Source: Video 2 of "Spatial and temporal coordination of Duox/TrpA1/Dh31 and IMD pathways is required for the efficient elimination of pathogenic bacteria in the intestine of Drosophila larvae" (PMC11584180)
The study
The authors feed third-instar (L3) Drosophila melanogaster larvae food mixed with GFP-producing bacteria, follow the bacteria through the translucent body of the living animal, and test what host genes (Duox, TrpA1, Dh31, the IMD immune pathway) do in the response. Different bacterial species are compared.

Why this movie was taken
It is part of the basic description of what happens to ingested bacteria in a control larva (the paper's control is Canton S). The larva was fed for 1 h on yeast mixed with Bacillus thuringiensis-GFP (Bt, an opportunistic Gram-positive bacterium; vegetative cells of a strain without Cry toxins), then moved to a glass slide in a wet chamber without food. Green is the GFP of the bacteria. Single panel, one whole larva, fluorescence macroscope, one image every 5 min for about 12 h; file frames appear to be repeated (433 frames, about 146 distinct). No clock, scale bar or orientation label is visible in the frames shown.

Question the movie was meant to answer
Where in the larva is the bacterial fluorescence after the meal, and do its position and intensity change over the following hours?

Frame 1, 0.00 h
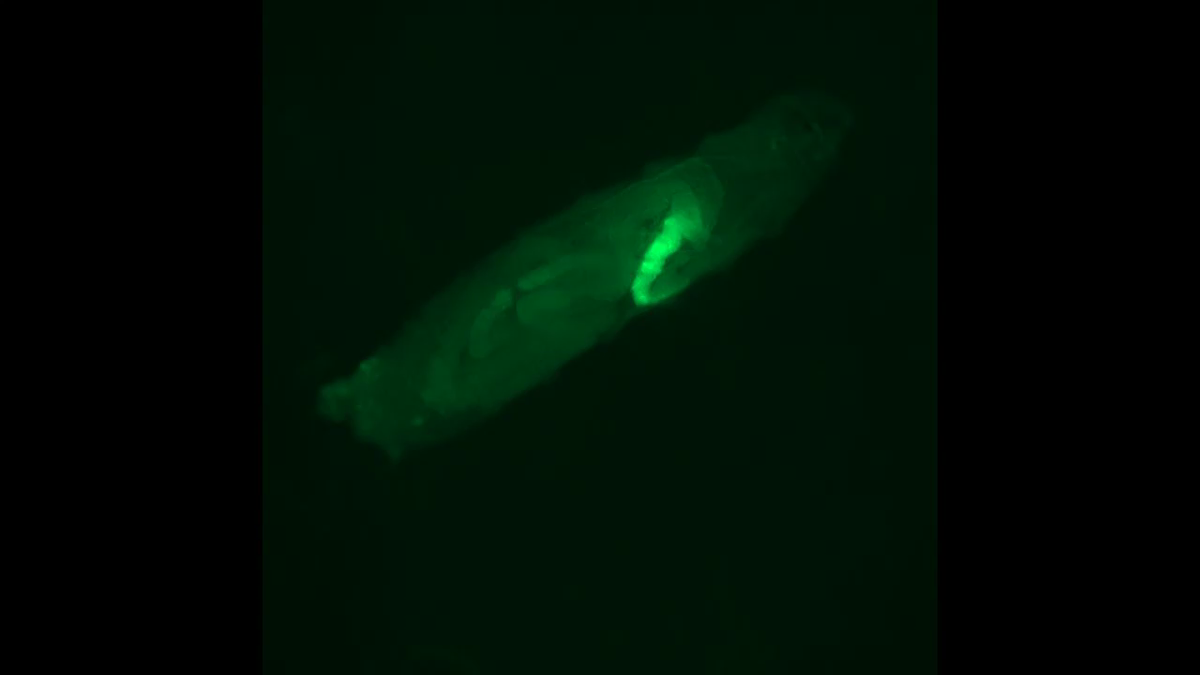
The larval gut is a muscle-wrapped epithelial tube. Food passes the foregut and proventriculus into the anterior midgut, then the acid-secreting middle midgut, posterior midgut and hindgut. A peritrophic matrix keeps ingested microbes off the enterocytes, while visceral muscle moves the contents along. From other work, Duox makes reactive oxygen species in the lumen, TrpA1 senses such oxidants, enteroendocrine cells release Dh31, which drives visceral muscle contraction, and IMD signalling induces antimicrobial peptides. The movie tests whether, with no new food, Bt-GFP is carried onward, expelled, held, multiplies or is destroyed.

At the start, the bacteria are not spread along the gut: GFP is concentrated in one short, bent stretch of tube, continuing more weakly at both ends. If the knobbly end carries the posterior spiracles and the tapered end is the head, as seems likely, this stretch lies in the anterior half and is probably anterior midgut. The loops further back glow only faintly, which could be a few bacteria, released GFP or autofluorescent gut contents. The sharp confinement of the signal suggests the bacteria are still inside the lumen. One frame cannot separate a bolus in transit from one being held, and GFP alone does not show that the cells are alive.

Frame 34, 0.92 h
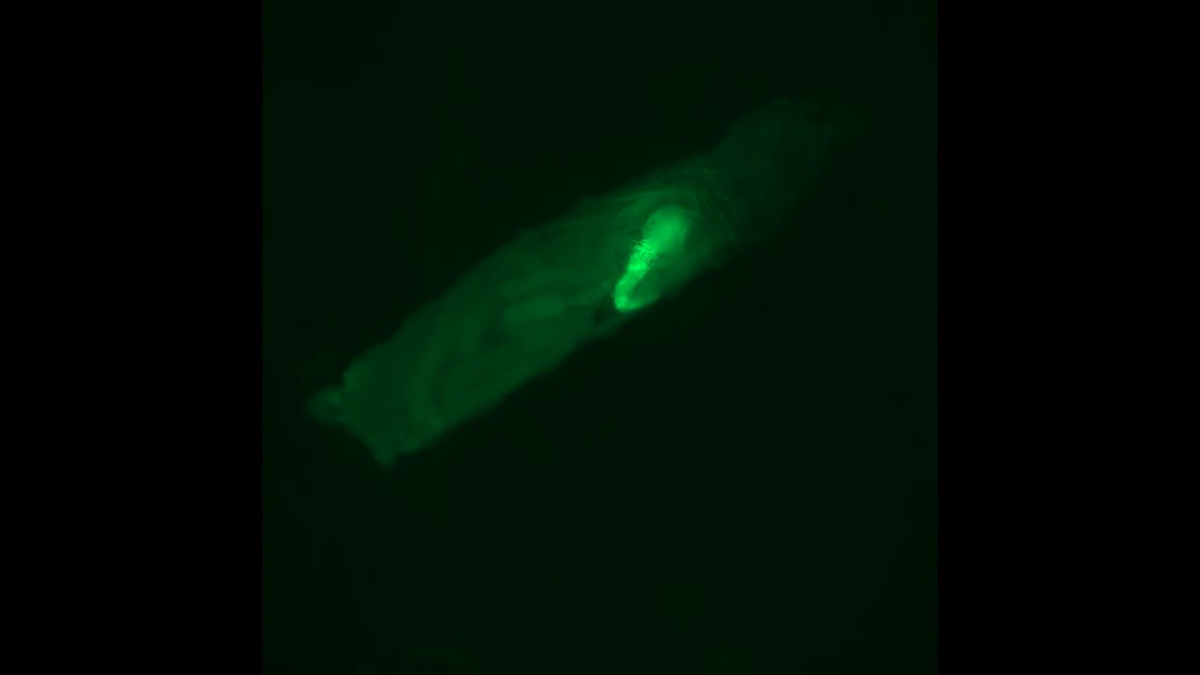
The bacteria are being held rather than carried through. For almost an hour the Bt-GFP mass stays in the same bent stretch of probable anterior midgut, with its rear limit still at the sharp bend, and the loops behind it do not brighten. The gut is not paralysed: the faintly glowing posterior loops shift, and their contents narrow and re-form between frames, as expected if visceral muscle is still squeezing them, although body movements contribute. A bolus that stays put in a moving gut favours local retention, perhaps by a constriction near the bend. Lack of new food pushing from behind could also slow transit, so this does not yet show an active block or a role for TrpA1 and Dh31.

In the last frame the headward end looks broader and rounder, so contents may have been pushed forward or the gut may have widened there; rotation of the larva could give the same view. GFP shows no steady loss or gain, so there is no sign yet of bacterial destruction or growth.

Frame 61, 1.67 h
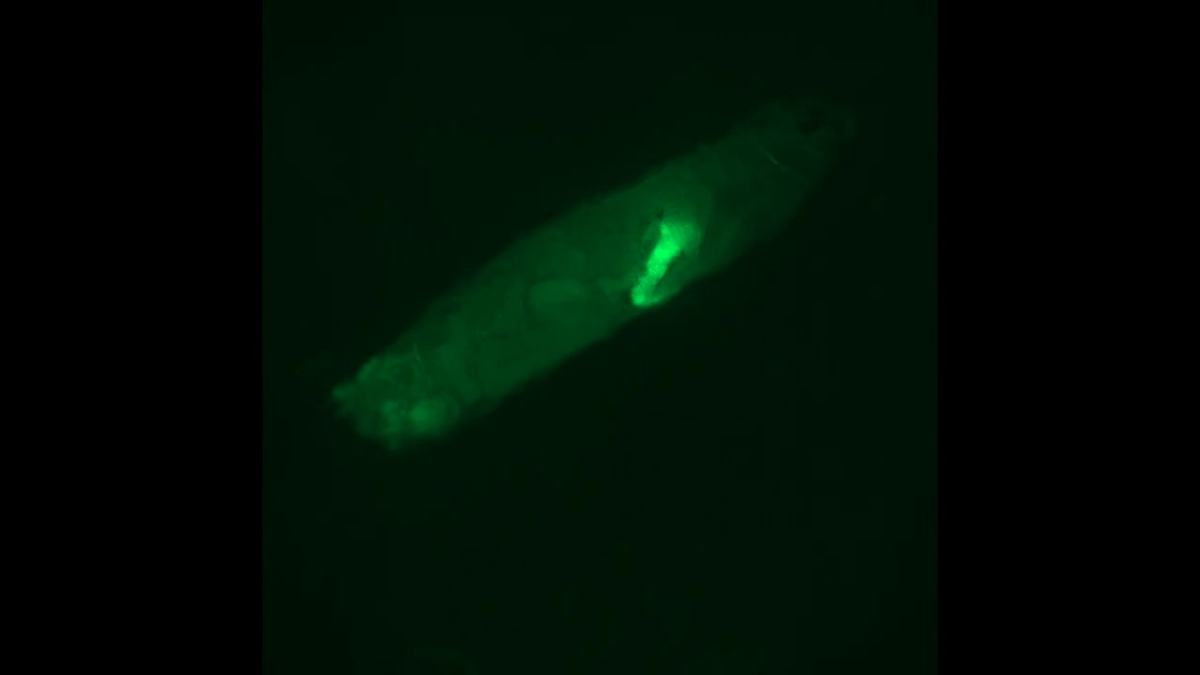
The larva is still holding the Bt-GFP in the same bent stretch of probable anterior midgut, now for more than an hour and a half without food. The rear limit stays at the sharp bend, and the bacterial mass shifts only as the body does. The rounded headward end is gone by 1.06 h and does not return, so the widening I suggested earlier was brief or due to posture, not lasting forward spread.

A weak patch appears near the tail at 1.06 h and becomes rounder by 1.67 h. It could be hindgut contents, perhaps a few bacteria that passed before the block or autofluorescent food. But fine structures at the tail come into view at the same moment, so a turn of the larva may simply have exposed it. The loops between do not brighten, which argues against the main mass leaking through. GFP shows no steady loss, so most of the reporter is intact, although that does not prove the bacteria are alive.

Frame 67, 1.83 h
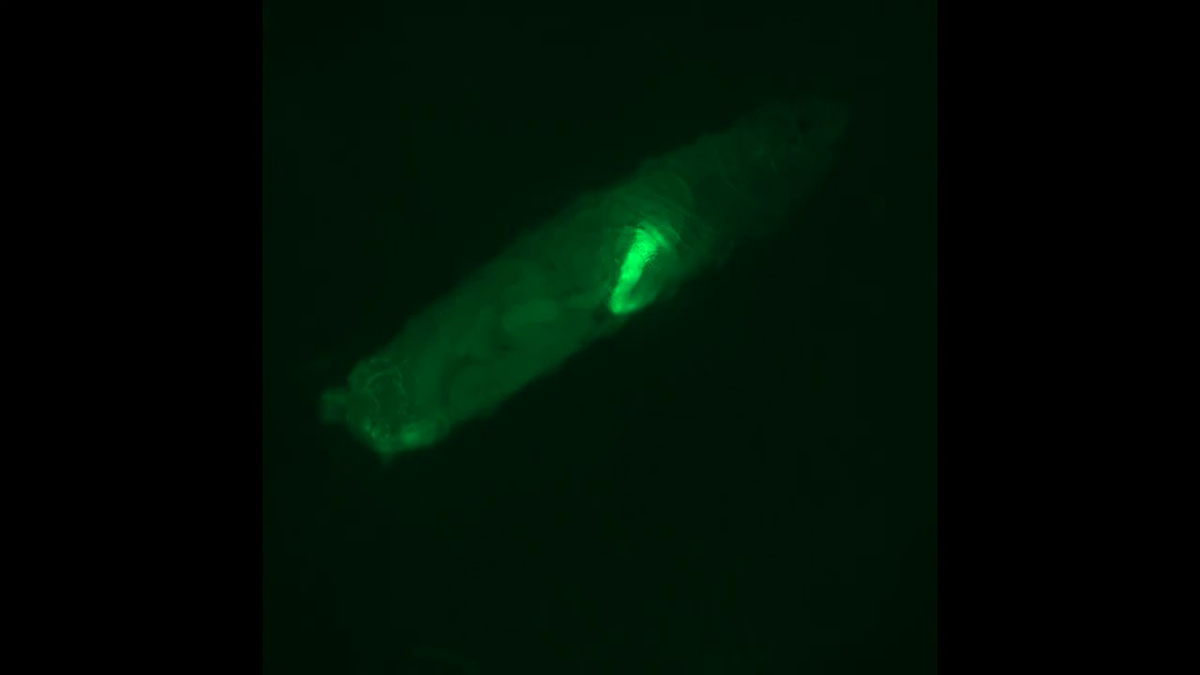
The larva keeps holding the Bt-GFP in the same bent stretch while its body changes posture. Almost nothing moves for the first five minutes. By 1.83 h the bacterial mass and the faint oval loop behind it have both moved tailward, although the head end has barely shifted. Because the loop moves at least as far as the bacteria, the gut is probably sliding inside the body wall, as the viscera do in crawling larvae, rather than passing the bolus along its lumen. The sharp bend remains the rear limit, and the narrow, weakly glowing segment beyond it does not brighten.

Fine curved rows now cross the headward end of the mass. They are probably cuticle folds or denticle rows lit by the GFP beneath, not bacteria escaping from the gut. The tail patch flattens as the probable spiracles push outward, which favours posture over the arrival of new contents. With the view altered, small differences in brightness say nothing about bacterial killing or growth.

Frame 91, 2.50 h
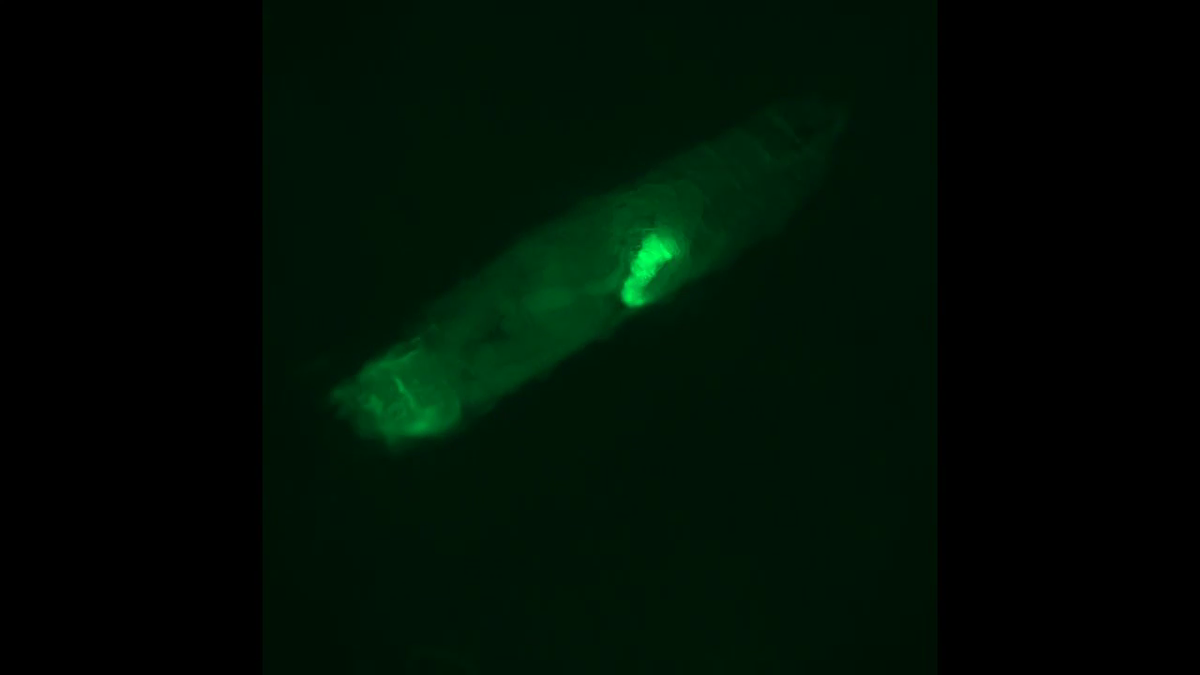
The larva still holds the Bt-GFP in the same part of the probable anterior midgut at 2.5 h, but the mass now looks more compact. Its smooth outline becomes lumpy from about 2 h. By 2.50 h it is shorter and blunt, and the weak limb turning back from the sharp bend has almost gone from view. Visceral muscle may be squeezing the gut wall around the contents and packing the bacteria together, though a turn of the larva could also foreshorten the tube. Bright GFP in a shorter mass therefore does not show growth.

A faint narrow tube leading from the oval loop now appears to run beside the mass, so I may have been wrong to place it just beyond the bend. Neither it nor the loop brightens.

The tail glow spreads by 1.94 h, and a bright crease joins it by 2.17 h. Folded, autofluorescent cuticle or a little excreted material are both possible, but no bolus is seen travelling there.

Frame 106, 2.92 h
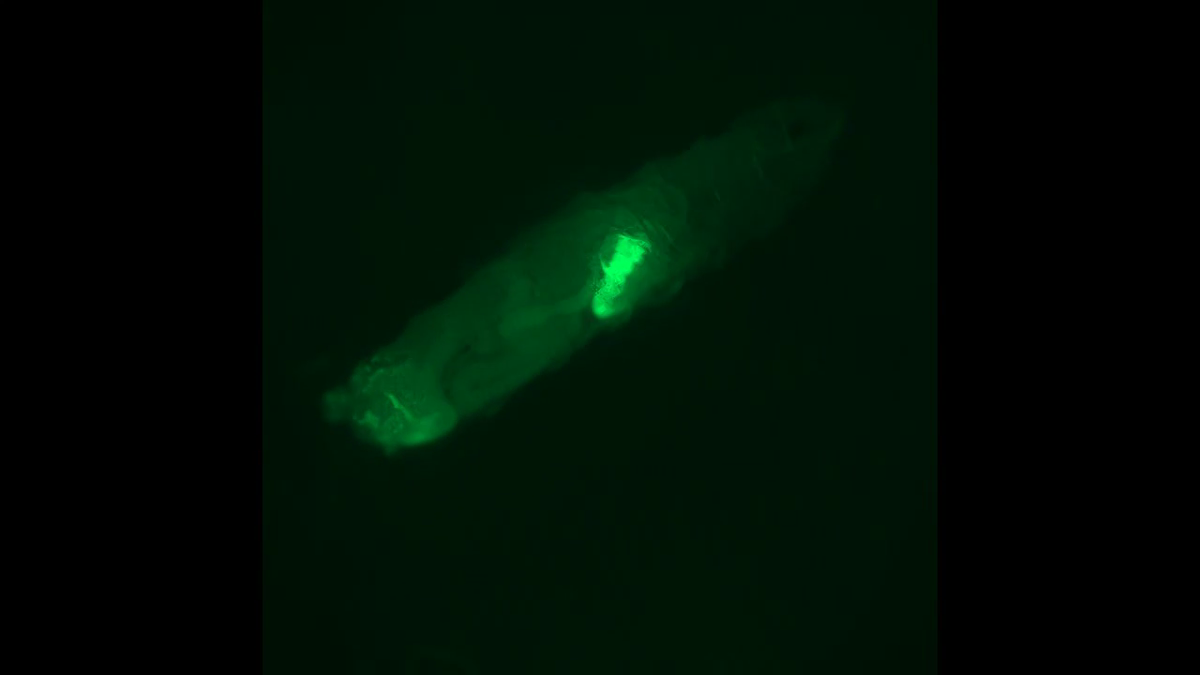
The larva still holds the Bt-GFP at nearly three hours, and the gut as a whole is sliding back and forth inside the body wall. The bacterial mass and the oval loop behind it move tailward together by 2.78 h, return headward by 2.83 h and are tailward again at 2.92 h, while both ends of the animal stay nearly fixed. This reversible, shared movement strengthens the case for viscera displaced by body-wall contractions, since the outline also wrinkles, rather than transit along the lumen.

The mass briefly looks beaded at 2.78 h, and the beading is gone five minutes later. Circular visceral muscle could be pinching the contents without propelling them, though overlying cuticle folds could give the same pattern. The fine spikes and speckling that follow probably come from denticles or folds lit from below.

The faint narrow tube now meets or crosses the mass near its rear end, but neither it nor the loop brightens. The mass looks brighter at 2.92 h, but its changing position under the cuticle makes this weak evidence for bacterial growth.

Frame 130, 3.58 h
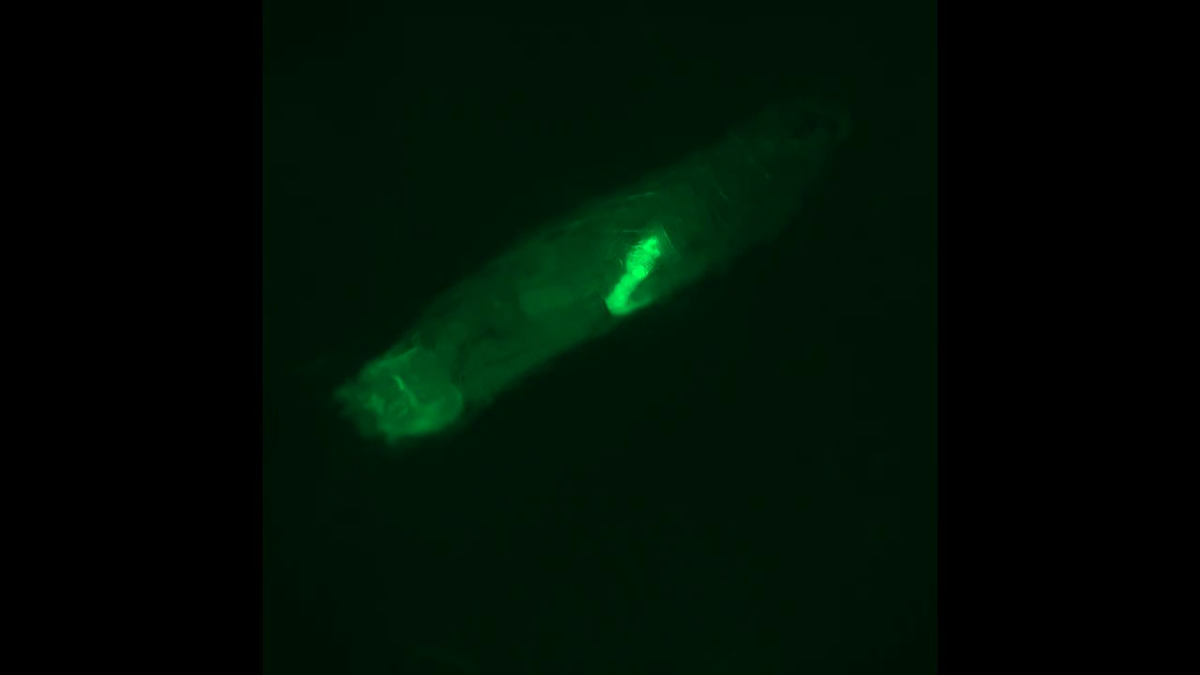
The larva still holds the Bt-GFP in the same gut segment at almost 3.6 h, and the weak limb beyond the sharp bend never emptied. This limb, hidden at 2.92 h, is obvious at 3.25 h, nearly lost at 3.36 h and back at 3.58 h. It shows best when the body outline is smooth and fades when it wrinkles, so body-wall contraction probably folds or turns the gut to hide it. The compaction I described at 2.50 h was therefore probably mostly posture.

The main mass also narrows and beads at 3.25 h, then broadens again within minutes. Visceral muscle may contribute, but the slimmer mass at 3.58 h is not evidence of bacterial destruction.

GFP on both sides of the bend argues against the bend itself being a closed gate. If the limb lies downstream, any constriction would be farther along it. The oval loop and tail region gain no clear signal, so nothing indicates onward passage.

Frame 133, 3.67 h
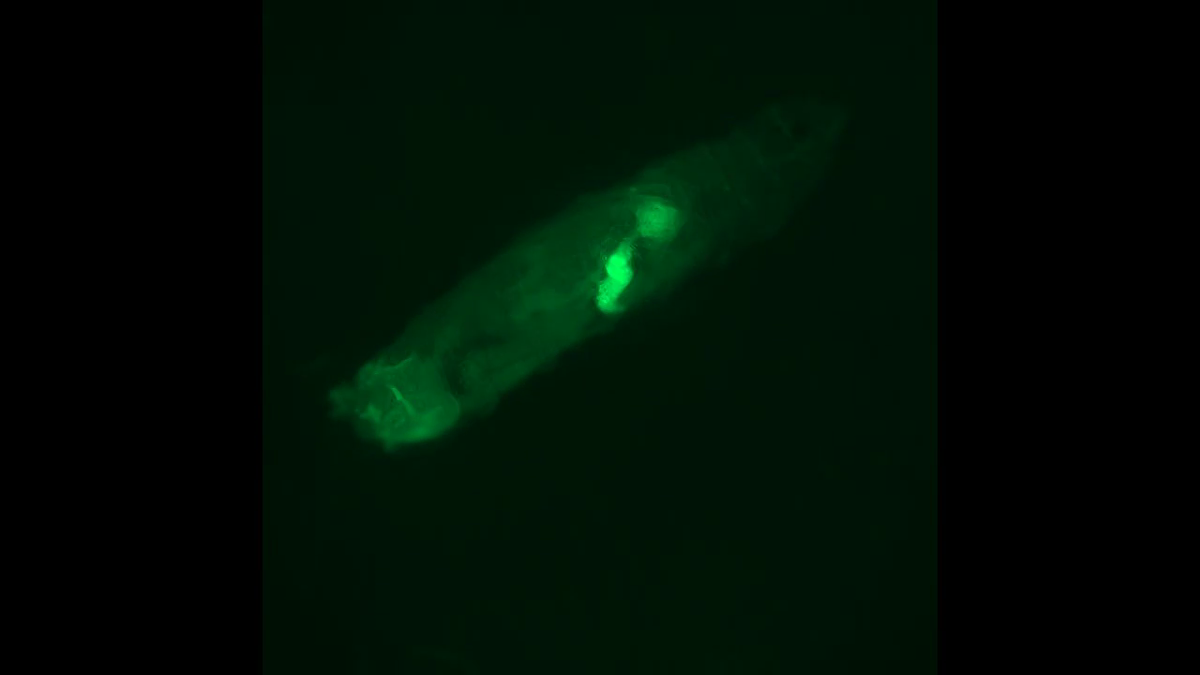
The gut has divided the held Bt-GFP into two connected parts within about five minutes. A broad, rounded, weaker patch appears headward of the main mass, joined to it by a thin, dim neck, while the bright part becomes shorter and lumpy. The probable explanation is that visceral muscle has pinched the tube and pushed some contents headward, swelling the lumen there. The lower GFP could mean bacteria diluted in fluid, or a segment lying deeper or out of focus.

Posture could also contribute: the mass has shifted slightly tailward, the limb beyond the bend is largely hidden and the oval loop is less distinct, so some of the patch may be gut that was previously out of view. At 1.67 h I said the rounded headward end did not return; a larger version may now have done so, making temporary gut expansion more plausible.

The loops behind and the tail gain no clear GFP, and none is seen leaving the mouth. The retained contents appear to be redistributed locally.

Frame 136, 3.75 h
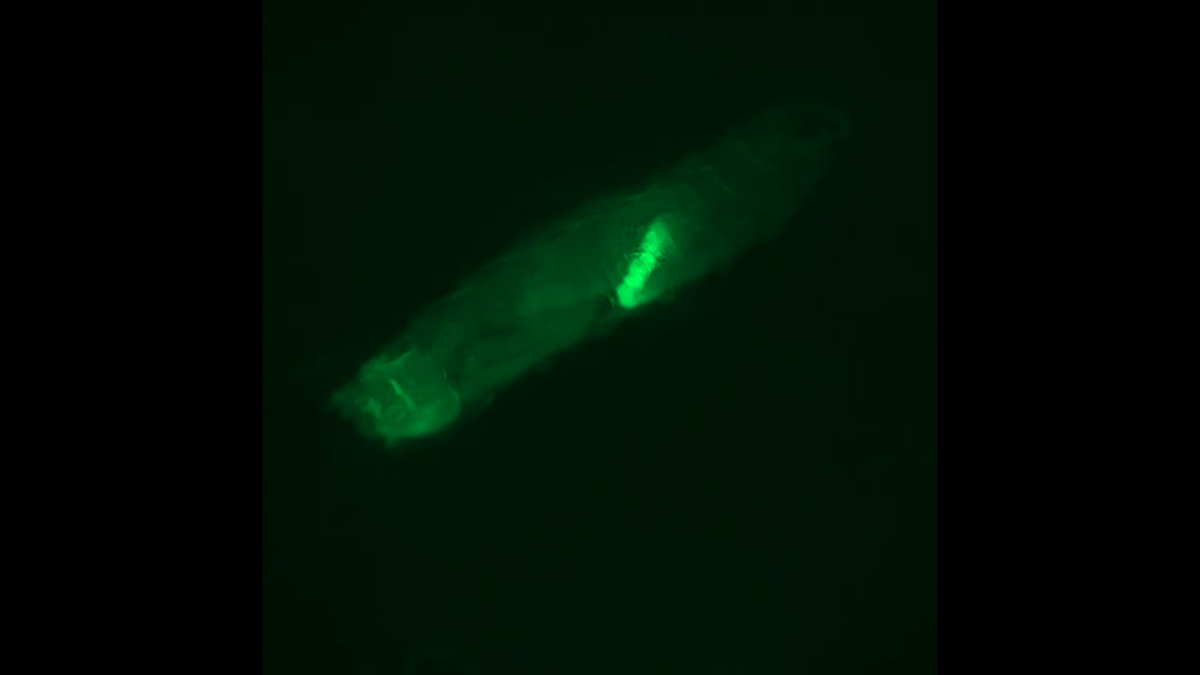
The gut has undone the split within about five minutes: the held Bt-GFP is again one continuous column, without the dim neck or the swollen headward patch. The column's headward tip now lies about where the patch was, and no GFP appears farther toward the head or in the loops behind. The patch contents therefore probably rejoined the main mass as the pinch relaxed and the wall narrowed around them. Such back-and-forth mixing would move bacteria locally without clearing them. Posture remains a rival explanation, because the rear end has also shifted headward and the oval loop is easier to see again.

The column has shallow, ring-like notches, which could be circular visceral muscle squeezing the tube, but fine creases crossing it show that cuticle folds contribute. A weak glow beside the rear end suggests that the limb beyond the bend still holds some GFP. The longer bright column reflects rearranged contents and is not evidence of bacterial growth.

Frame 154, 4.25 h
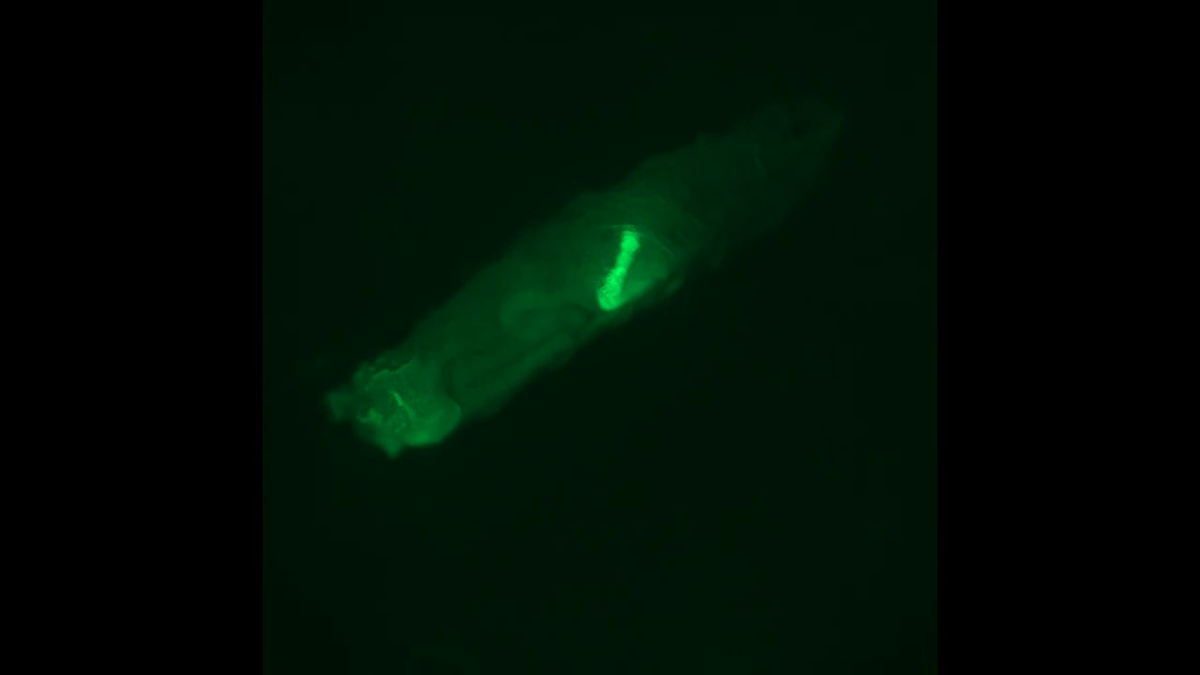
The gut still keeps Bt-GFP on both sides of the sharp bend, but the mass now begins to lose fluorescence. From about 3.8 h the column dims steadily, and by 4.25 h it has lost roughly a quarter of its signal. The tail and the loops behind stay almost equally bright, so failing illumination is unlikely. Position alone does not explain it either, because the column is dimmer than it was near 3 h with the bend in the same place. Killing with breakdown of GFP may be starting; acid quenching or dilution would look similar at this stage.

The column narrows headward of the bend by 3.92 h, looks banded at 4.00 h, and is slimmer but more continuous by 4.25 h. Circular visceral muscle may be squeezing it, although spiky glow beside it at 4.00 h suggests that cuticle folds add to the banding. The two-part split does not return.

The weak limb beyond the bend stays visible even as the body outline wrinkles, so rotation of the larva may matter more than wrinkling. It glows a little more than before, so some GFP may have entered it, but too little to balance the column's loss. The oval loop becomes hook-shaped without gaining strong GFP, which fits gut repositioning.

